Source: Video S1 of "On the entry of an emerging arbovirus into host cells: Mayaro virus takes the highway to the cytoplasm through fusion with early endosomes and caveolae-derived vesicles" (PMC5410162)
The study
The authors track fluorescently labelled Mayaro virus, an alphavirus, in cultured Vero (African green monkey kidney) cells, and test with inhibitors and compartment markers which route it uses to get in.

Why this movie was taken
It is the live time-lapse part of the study, made to follow single particles. Untransfected Vero cells received virus at 10 PFU/cell for 15 min at 4 °C to synchronise binding, and were then warmed to 37 °C on the microscope stage; time zero is the start of warming. The viral envelope carries the lipophilic dye DiD at a density at which it quenches itself; it should brighten if the envelope merges with a cell membrane and the dye is diluted. Single panel: DiD signal overlaid on brightfield (grey). Colour codes DiD intensity, from red (low) to green (high). No cell compartment is labelled. One frame per second, clock printed from 0 to 199 s. Scale bar 10 µm.

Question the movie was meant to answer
How do individual virus particles move after warming, and does their DiD intensity change, when and where?

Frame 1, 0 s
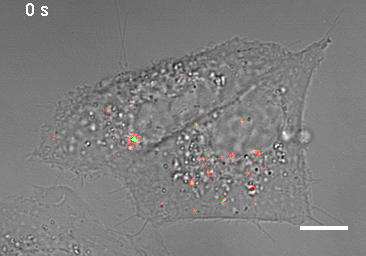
Two neighbouring Vero cells, pressed together along an oblique border, are meeting Mayaro virus, an enveloped alphavirus about 70 nm across. In alphaviruses generally, E2 attaches the particle to surface receptors, the cell takes it up by endocytosis, and endosome acidification triggers E1 to fuse the viral and endosomal membranes, freeing the nucleocapsid into the cytoplasm. Cold allows binding but largely blocks uptake and fusion, so warming should release the particles into this pathway together. The DiD in the envelope tests the fusion step: mixing with a larger cell membrane dilutes the dye and relieves its self-quenching.

At the start of warming, most DiD spots are dim, as expected of envelopes still quenched. Many lie over the granule-rich cytoplasm beside the lower cell's nucleus, with fewer over the upper cell. With no compartment marker and only a flat view, they could be on the overlying plasma membrane or already inside.

One spot in the upper cell, close to the shared border, already has a high-intensity core. It may be a cluster of virions or an envelope that has already dequenched; a single frame cannot separate these. Both cells look healthy, spread and anchored by thin retraction fibres, with clear nuclei and abundant vesicles.

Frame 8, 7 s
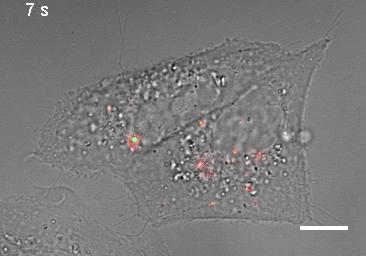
The lower cell has probably already taken in at least one virus-laden carrier and is hauling it along a microtubule. A DiD spot among the granules beside the nucleus barely shifts until 4 s, then runs toward the nucleus, covering about 2 µm in each of the next two seconds before slowing near other dim spots. This pause and straight run is hard to explain by diffusion or by the usually slower actin-driven drift of surface-bound virus. In other cells, dynein moves endosomes inward at such speeds, so dynein is likely here, though no motor or microtubule is labelled. A run this soon after warming suggests that the particle was internalised before time zero, or that the dye sits in a cell vesicle.

The spot does not brighten lastingly as it travels, so movement is not yet accompanied by clear dequenching. The intense spot in the upper cell stays in place. A particle near the shared border gains a small bright core only at 7 s, after several seconds of flicker, too briefly to call fusion.

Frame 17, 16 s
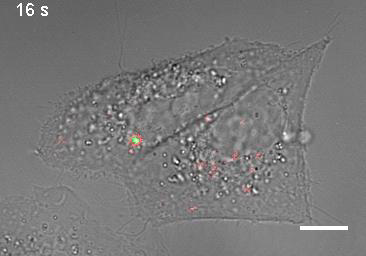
The cells move different particles in different ways, and the upper cell's intense spot gives the first DiD rise that could be dequenching. Its high-intensity core roughly doubles in area between 12 and 14 s and is still enlarged at 16 s, while the spot shifts little. Other spots do not brighten with it and brightfield sharpness holds, so a whole-field focus change is unlikely. Fusion of one virion in an already bright cluster would fit, as would a small rise of this spot into the focal plane; a few seconds are too short to decide.

In the thin margin of the lower cell, one dim spot glides steadily along the cell edge, away from the nucleus, covering about 4 µm in 9 s. This looks more like transport than diffusion, so it is probably a carrier on a microtubule running parallel to the edge. At roughly 0.5 µm/s, myosin on actin or surface drift is less likely but not excluded.

The particle at the shared border loses its bright core by 10 s while stepping about 2 µm along that border, then hovers there. Lasting dequenching should not reverse like this, so the core was flicker or a focus change, not fusion. Most spots beside the lower nucleus only jostle, as if held among crowded vesicles.

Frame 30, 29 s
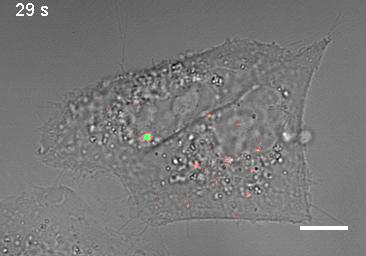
The upper cell now begins to transport the intense DiD spot, which keeps its enlarged core, so it is probably an internal carrier and the strongest dequenching candidate so far. The spot wanders within about a micrometre until 25 s, then moves just over 2 µm in 4 s, fastest after 27 s, into the cytoplasm between the nucleus and the shared border. The nucleus does not shift with it. A pause followed by a run suggests a carrier engaging a microtubule motor, although actin-driven surface movement remains possible.

Its high-intensity core reaches nearly three times its opening area at 20-22 s, then settles at about twice that area through 29 s. In tracking of DiD-labelled chikungunya virus, a more than twofold intensity rise within 1-2 s is scored as fusion (PMC7413472). Here a fast rise has lasted about 16 s in one particle alone. The spot was bright from the start, however, and its dim rim shrinks as it leaves, so a depth change may contribute.

In the lower cell, the marginal carrier slows to about 0.2 µm/s and then hovers, so its transport is intermittent. The border particle steps just over 1 µm along the border at 17-18 s, returns by 26 s and flickers; the perinuclear spots mostly jostle. None of these shows sustained dequenching.

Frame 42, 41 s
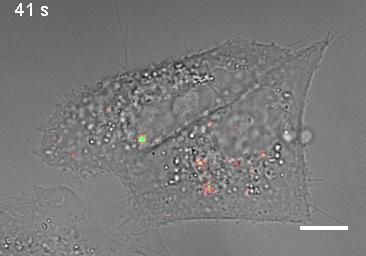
The upper cell reverses its intense DiD cargo, so the carrier probably moves both ways along its track. The cargo continues about 1 µm until 33 s, then backs away from the nucleus along the shared border, covering roughly 2 µm in 8 s. Opposing dynein and kinesin on one endosome would explain this, though the slow pace (about 0.25 µm/s) also fits actin-based movement. Its core stays at about twice its opening area but grows no further, so the earlier DiD rise has survived a change of direction.

The border particle moves about 3 µm into the lower cell between 33 and 35 s, then settles beside the nucleus after a partial return, still dim. The lower cell has probably engaged it with a motor, perhaps inside an endosome; that it was taken up just then is a guess.

Below the lower nucleus, a faint spot enlarges over 38-41 s and gains a few intermediate-to-high-intensity pixels. This could be the onset of dequenching, or particles clustering or coming into focus. Its nearest perinuclear neighbour also gains intermediate pixels at 41 s, which favours focus. Dim spots also emerge in the upper cell's outer lobe, where refocusing is equally possible.

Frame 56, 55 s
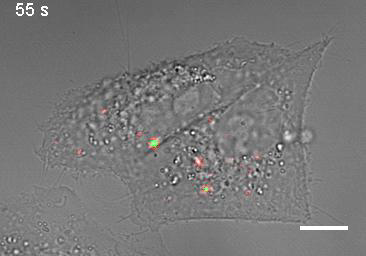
The lower cell now holds a second fusion candidate. The spot below its nucleus, which had only a few brighter pixels at 41 s, forms a high-intensity DiD core by 43 s that is broad through most of 48-54 s, while the spot shifts about 1 µm. E1 may have merged the envelope with an endosomal membrane, diluting the dye; the related chikungunya virus fuses on average 38 s after reaching an early endosome (PMC7413472). But this rise takes several seconds rather than one step, and the nearest perinuclear spot gains a few intermediate-to-high pixels at 41-46 s before dimming. A change of focal depth could therefore explain part of both rises; in that chikungunya study, particles bound near the nucleus were excluded because the cell there is thicker than the focal plane. The core dips at 55 s but stays above its starting level, so vertical movement or particle clustering also remains possible.

In the upper cell, the intense cargo rests until 43 s, moves about 2 µm to the shared border by 48 s, then creeps about 1 µm along it. At roughly 0.4 µm/s, motor transport of a carrier or actin-driven motion beneath the membrane could explain this. Its core wavers but keeps about twice its opening area.

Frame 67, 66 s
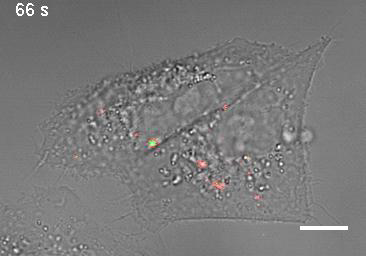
The lower cell's fusion candidate now loses its bright state as the cell begins to move it. The DiD spot below the lower nucleus keeps a high-intensity core until 63 s, stretches and loses it at 64 s, regains a small core at 65 s and has lost it again by 66 s, having shifted roughly 2.5 µm sideways since 60 s. Such movement suggests a carrier engaging a motor. Restored quenching is unlikely, so a bright state of about 20 s that flickers out on departure may have been clustering or a focus change, and the case for fusion is weaker. Fusion is not excluded: dye spreading through a larger or tubular endosome, or motion blur, could also lower the peak.

Along the shared border, a dim particle fades from view by 59-60 s. Probably the same one reappears at 61 s and covers over 2 µm along the border between 64 and 66 s, without lasting brightening. At about 1 µm/s, microtubule transport is likely.

The upper cell's intense cargo backs away about 1 µm and returns, so its carrier seems tethered or pulled both ways; its enlarged core persists.

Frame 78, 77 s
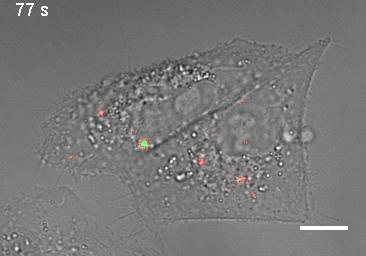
The lower cell keeps carrying the former fusion candidate, whose DiD stays mostly dim. It glides about 3 µm beneath the nucleus between 66 and 75 s, then covers nearly 2 µm in 2 s. This directed run with its late speed-up suggests a motor-driven carrier, probably an endosome. A few brighter pixels at 69-70 s do not last, so fusion gains no support here.

Another dim particle moves about 3 µm from the lower nuclear edge onto the nuclear outline by 72-73 s, then stays there. It probably lies in the thin cytoplasm or on the membrane above or below the nucleus; alphaviruses replicate in the cytoplasm, so nuclear entry is unlikely.

The particle along the shared border covers about 1.5 µm by 68 s, then creeps and fades, with intermediate flickers but no lasting dequenching.

The upper cell's intense cargo hovers until 73 s, then moves about 1.5 µm toward the outer lobe, so any tether was temporary. Its core shrinks briefly at 74 s as it moves and recovers by 77 s only to the size it had at 69-70 s, so the journey neither adds to the earlier DiD rise nor ends it.

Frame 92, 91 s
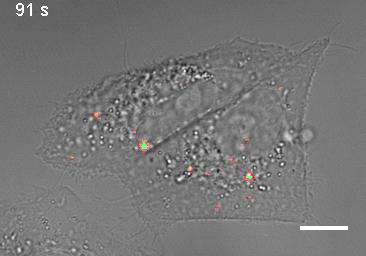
The lower cell halts the former fusion candidate beneath the nucleus, and its DiD brightens again. The carrier finishes its run with about 1.5-2 µm by 79 s, then hovers within roughly half a micrometre. Intermediate DiD levels are clear by 84 s, and a high-intensity core forms at 85-86 s and persists to 91 s. The neighbouring perinuclear spot flickers to intermediate at 80-83 s but is dim again once this core forms, so a uniform focus change is a poor explanation. Fusion after arrival would fit, but this same carrier, if tracked correctly, already brightened and dimmed once. Such a cycle fits depth changes or virions clustering inside one endosome better than a single irreversible dequenching, unless a second virion has fused.

The particle at the shared border creeps until 84 s, then probably runs about 4 µm along the lower nucleus's upper edge by 86 s and stops. About 2 µm/s points to a microtubule motor, again without lasting brightening. The upper cell's intense cargo stays put, its core wavering around the enlarged size it has held since the first half-minute.

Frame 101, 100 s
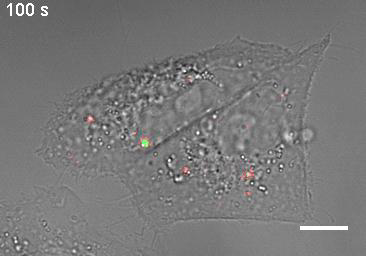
The lower cell's former fusion candidate loses its bright DiD core a second time, which further weakens the case for fusion. The core breaks up by 92-94 s, recovers at 95-96 s, and is mostly dim by 97-100 s. The carrier stays within about half a micrometre throughout, so motion blur cannot explain this loss. Vertical movement of a particle or a cluster fits best, though dye spreading after fusion is not excluded. The upper cell's intense cargo, also nearly still, behaves differently: its already enlarged core widens further at 98-99 s and is falling back at 100 s, without losing its bright state.

Elsewhere the lower cell keeps moving dim cargo. A spot beside its nucleus shifts about 2 µm along the nuclear edge by 96 s, a pace suggesting a motor. Another moves about 2.5 µm outward among the refractile vesicles by 96 s, then returns over half that distance by 100 s, as a carrier pulled by opposing motors might. Neither brightens lastingly.

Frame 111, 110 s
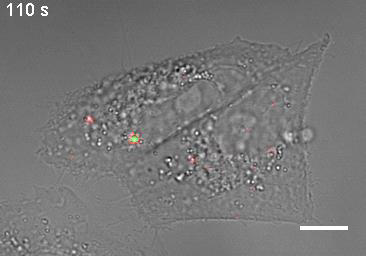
The lower cell picks up the former fusion candidate again and carries it to the far side of its nucleus. Assuming one carrier throughout, it shifts little until 103 s, slips about 1.5 µm by 105 s, pauses, then covers roughly 4 µm between 107 and 110 s. That stop-and-go run at over 1 µm/s points to a microtubule motor. The few brighter DiD pixels at 100-103 s disappear, and the signal is faint by 108 s. Motion blur may contribute, but fusion gains no support.

At the opposite edge of the same nucleus, a dim particle holds until 105 s, then moves about 2 µm inward to the nuclear outline by 108 s and nearly stops, as a dynein-driven endosome might.

The upper cell moves its intense cargo more slowly, about 2.5 µm away from the shared border in 10 s. At 0.25 µm/s, intermittent motor transport or actin-based motion could explain this. Its core, enlarged for some 90 s, shrinks by about a third between 101 and 105 s and stays smaller. Dye spreading after fusion could lower it, but brightfield sharpness slips slightly and fewer dim spots are visible over the same seconds, so depth or bleaching is at least as likely.

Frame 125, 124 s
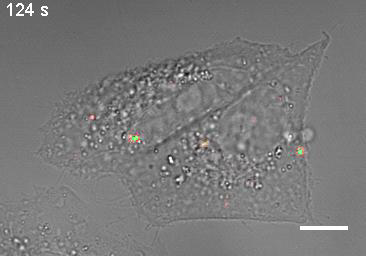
The lower cell now appears to send the former fusion candidate outward, and its DiD brightens sharply on the way to the cell edge. If this is one particle, it covers about 2 µm by 112 s, slows beside refractile vesicles, then runs roughly 2.5 µm between 117 and 119 s, a pause and run that would fit kinesin carrying an endosome. A high-intensity core appears during this run at 118 s and persists to 124 s as the particle creeps along near the margin. Membrane fusion could dequench it, but this would be its third brightening, so reaching the focal plane in the thinner margin or joining another particle fits at least as well. A different particle entering focus is also possible.

On the other side of the nucleus, the cell moves a dim particle nearly 4 µm toward the nuclear edge by 115 s, probably by dynein, then holds it. Intermediate DiD signal appears in it at 113 and 116 s, fades, and returns at 124 s, too briefly to indicate fusion. The upper cell's intense cargo hovers within about 1 µm until 122 s and then begins to shift toward the nucleus, without lasting core growth.

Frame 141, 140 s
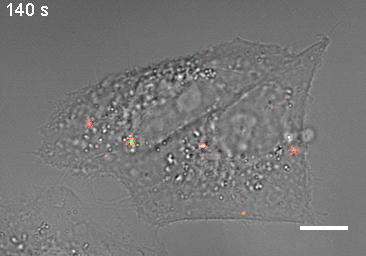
The lower cell pulls the former fusion candidate back from its edge, and the particle's third bright phase ends abruptly. It holds still near the margin with a high-intensity DiD core of steady size until 133 s, then loses the core within one second as it steps just under 1 µm inward, leaving a mostly dim spot at 140 s. Brightness that lasts about 15 s and vanishes with an inward step fits a depth change or rearranging virions better than lasting dequenching.

On the inner side of the same nucleus, the cell holds a particle that stays at intermediate DiD from 124 to 130 s, with a few high-intensity pixels, dims at 131-133 s and brightens again at 134-136 s while shuttling about 1 µm. Seven seconds is longer than a flicker, but the reversal again argues against irreversible dequenching.

Meanwhile the cell carries a dim particle outward toward its free edge. It creeps until 132 s, covers nearly 3 µm by 137 s, then slows. A run at about 0.6 µm/s suggests a kinesin-driven carrier, though actin-based transport is possible; it gains only a slight late brightening.

The upper cell's intense cargo moves about 1 µm farther toward its nucleus by 126 s and returns about 2 µm by 130 s, then hovers without core growth.

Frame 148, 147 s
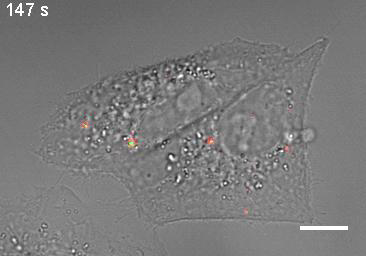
The lower cell draws two virus particles inward, without lasting dequenching of either. The particle beside its nucleus barely moves until 142 s, advances about 1 µm by 144 s, then stalls just short of the nuclear edge. Its intermediate DiD signal peaks at 145 s but falls within a second, too briefly to support fusion. The former fusion candidate holds until 142 s, then creeps nearly 2 µm from the cell edge toward the perinuclear vesicles as its last bright pixels fade. Dynein pulling through crowded cytoplasm would explain both, though at about 0.3 µm/s the slower particle could be actin-driven.

A very faint spot probably crosses about 4 µm over the nuclear outline, likely in cytoplasm or on membrane above or below the nucleus. In the upper cell's outer lobe, a particle shifts about 1 µm outward and gains intermediate DiD from 144 s. It becomes more compact as it does so, and brightfield focus drifts, so refocusing could explain this. The intense upper-cell cargo stays put.

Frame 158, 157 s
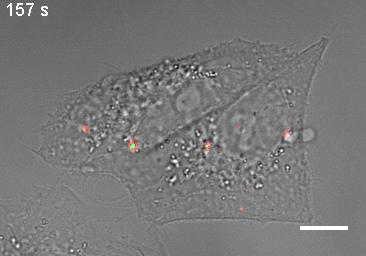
The lower cell resumes hauling the former fusion candidate inward. This carrier stays almost fixed until 152 s, then covers about 3 µm in 5 s to refractile vesicles at the outer edge of the nucleus. At roughly 0.6 µm/s after a pause, dynein engaging a microtubule is likely, though actin-driven movement remains possible. Its DiD stays mostly dim, so perinuclear arrival brings no clear dequenching.

On the opposite side of that nucleus, another particle shows intermediate DiD from about 150 s and a brief high-intensity core at 155 s, while slipping about 1 µm among the granules after 152 s. It is mostly low again by 157 s, too brief a rise for lasting fusion.

The upper cell's outer-lobe particle loses its intermediate signal by 152 s while moving about 1 µm, supporting a focus or depth change over dequenching. The intense upper-cell cargo shifts less than 1 µm, its core only wavering. None of these particles shows an irreversible DiD increase.

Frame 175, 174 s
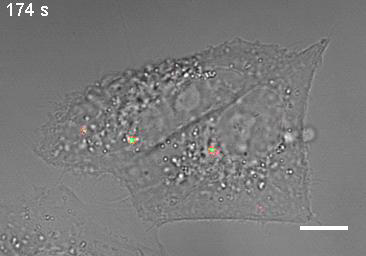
The lower cell holds a new fusion candidate among the granules on the inner side of its nucleus. The particle that brightened briefly at 155 s regains high-intensity DiD pixels at 159 s and, while varying in size, keeps some in every second to 174 s, strongest at 165-167 s and again at 174 s, after drifting only about 1 µm. This sustained state is what dequenching should give, yet it was reached through repeated flickers rather than one step. A dim spot lies beside it from about 164-166 s, so carriers meeting, or virions clustering in one endosome, would fit as well as fusion.

The same cell moves the former fusion candidate about 4 µm along the outer nuclear edge by 166 s, in two steps. It fades as it goes and is lost by 174 s, probably by leaving focus. A marginal particle stalls until 168 s, then covers about 2.5 µm along the free edge in 3 s, as intermittent motor transport would.

The upper cell's intense cargo loses almost all of its already reduced core between 169 and 172 s and regains it at 174 s, after shifting over 1 µm. Recovery this fast suggests depth or focus, not renewed fusion.

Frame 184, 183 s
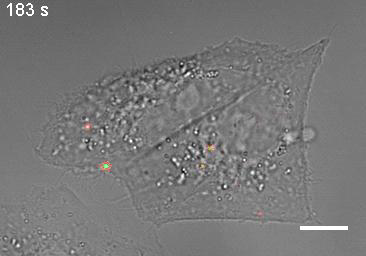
The upper cell sends its intense DiD cargo toward its margin on the longest run so far. The cargo hovers until 178 s, covers nearly 5 µm by 180 s, slows, then advances again, ending about 8 µm from its start, near the cell edge. A burst above 2 µm/s strongly suggests a carrier on a microtubule, probably kinesin-driven; it makes the earlier actin or surface alternatives less likely for this particle. Its high-intensity core shrinks in transit and recovers by 183 s, so this outward movement starts no new dequenching.

In the lower cell, the new fusion candidate separates into two DiD spots. A second spot appears about 2.5 µm away at 176 s and lies nearly 5 µm away by 178 s; both then hold at mostly intermediate signal. Two overlapping carriers moving apart, or one endosome dividing, would explain this, so the compact core at 174 s may have owed something to summed signal. The spot left beside the nucleus stays above its dim level after the split, so fusion is not excluded. The outer-lobe and marginal particles shift only about 1 µm and stay dim.

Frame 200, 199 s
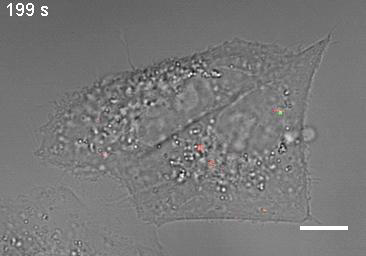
The upper cell's intense cargo stalls near the margin, shifting only about 1-1.5 µm, until its DiD core shrinks by 196 s. By 199 s only a faint spot remains, nearly 2 µm inward if it is the same particle. Brightfield focus changes slightly too, so a depth shift is likelier than sudden dye loss; release from the cell is not excluded.

Beside the outer edge of the lower nucleus, near where the former fusion candidate vanished, a dim spot appears at 185-186 s. It drifts about 1.5 µm, reaches intermediate DiD at 191 s and high intensity from 192 s, and stays bright to 199 s. Fusion could explain this, but so could a carrier rising into focus, and the movie ends before longer persistence can be tested.

Of the two separated perinuclear spots, the one beside the nucleus regains a high-intensity core at 184-187 s with its partner about 4 µm away, so overlap alone did not make it bright. It fades by 193-194 s, ending a raised DiD phase of some 34 s that began at 159 s. The other moves about 2 µm between 191 and 194 s, supporting independent carriers, and both end dim. Over these 199 s, the movie supports intermittent, probably motor-driven transport more strongly than any fusion event.

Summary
In alphaviruses generally, virions bind receptors, enter by endocytosis, and fuse with an endosomal membrane when acid triggers E1. Here DiD reports envelope mixing, while the host cell supplies the transport. At 0 s, two adjoining Vero cells already carry mostly dim particles, many beside the lower cell's nucleus, plus one bright cargo in the upper cell. That cargo's high-intensity core about doubles at 12-14 s and stays enlarged until about 101 s, then declines. It shuttles within about 5 µm until 178 s, runs nearly 5 µm by 180 s, and fades near the margin by 199 s. The lower cell moves particles in pauses and runs: about 2 µm/s toward the nucleus by 7 s, then along its edge, outward and back. Probably one carrier brightens at 43-63 s, dims, passes beneath the nucleus, brightens again at 85-91 s and at 118-133 s near the margin, then dims within a second and returns inward by 157 s. Microtubule motors probably drive the fast runs, but neither motors nor endosomes are labelled.

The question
The movie answers this partly. It shows movement clearly: particles jostle, pause, reverse and run at roughly 0.2 to over 2 µm/s, inward, outward and along cell borders (0-7, 107-110, 178-180 s). DiD intensity does change. In the upper cell, one already bright cargo rises at 12-14 s and holds for nearly 90 s, the fastest and longest-held rise. In the lower cell, rises occur below the nucleus (43-63 s), beneath it (85-91 s), near the margin (118-133 s), among granules on its inner side (159-193 s), and beside its outer edge (191-199 s). All but the last reverse, and the last is cut off by the end. The upper-cell rise fits dequenching best because no other spot brightened with it. Yet that spot was bright from the start, and depth changes, focus drift or virion clustering remain possible for every case, so the time and place of fusion stay unproven.

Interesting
First, many DiD spots lie over perinuclear cytoplasm at 0 s, and one runs by 4-7 s. Some virus may have been internalised before time zero, or dye may have transferred to cell vesicles. In a chikungunya study, fast directed runs came after clathrin-mediated uptake, and half the particles fused only within 7-8 min (PMC7413472), so runs and rises within seconds of warming are early. Confidence is moderate. Acid-stripping surface virus before warming, with capsid co-labelling, would test this.

Second, one probable carrier brightens and dims three times (43-133 s), and a perinuclear spot separates into two at 176-178 s. Virions may share carriers, meeting and parting as endosomes fuse and divide. Confidence is low to moderate, because identity depends on tracking. Fast three-dimensional imaging with Rab5 and Rab7 markers and two virus colours would test it.

Third, visible spots fall from roughly 13 at the start to about five at the end, with much of the drop between about 95 and 120 s, when the upper cargo's core also shrinks. A shared change in depth or focus, with bleaching, is likeliest, but fusion could also spread dye below detection, or virus could detach. Confidence in the decline is moderate, in its cause low. Volumetric counts with fixed-cell bleaching controls, with and without bafilomycin, would separate these.

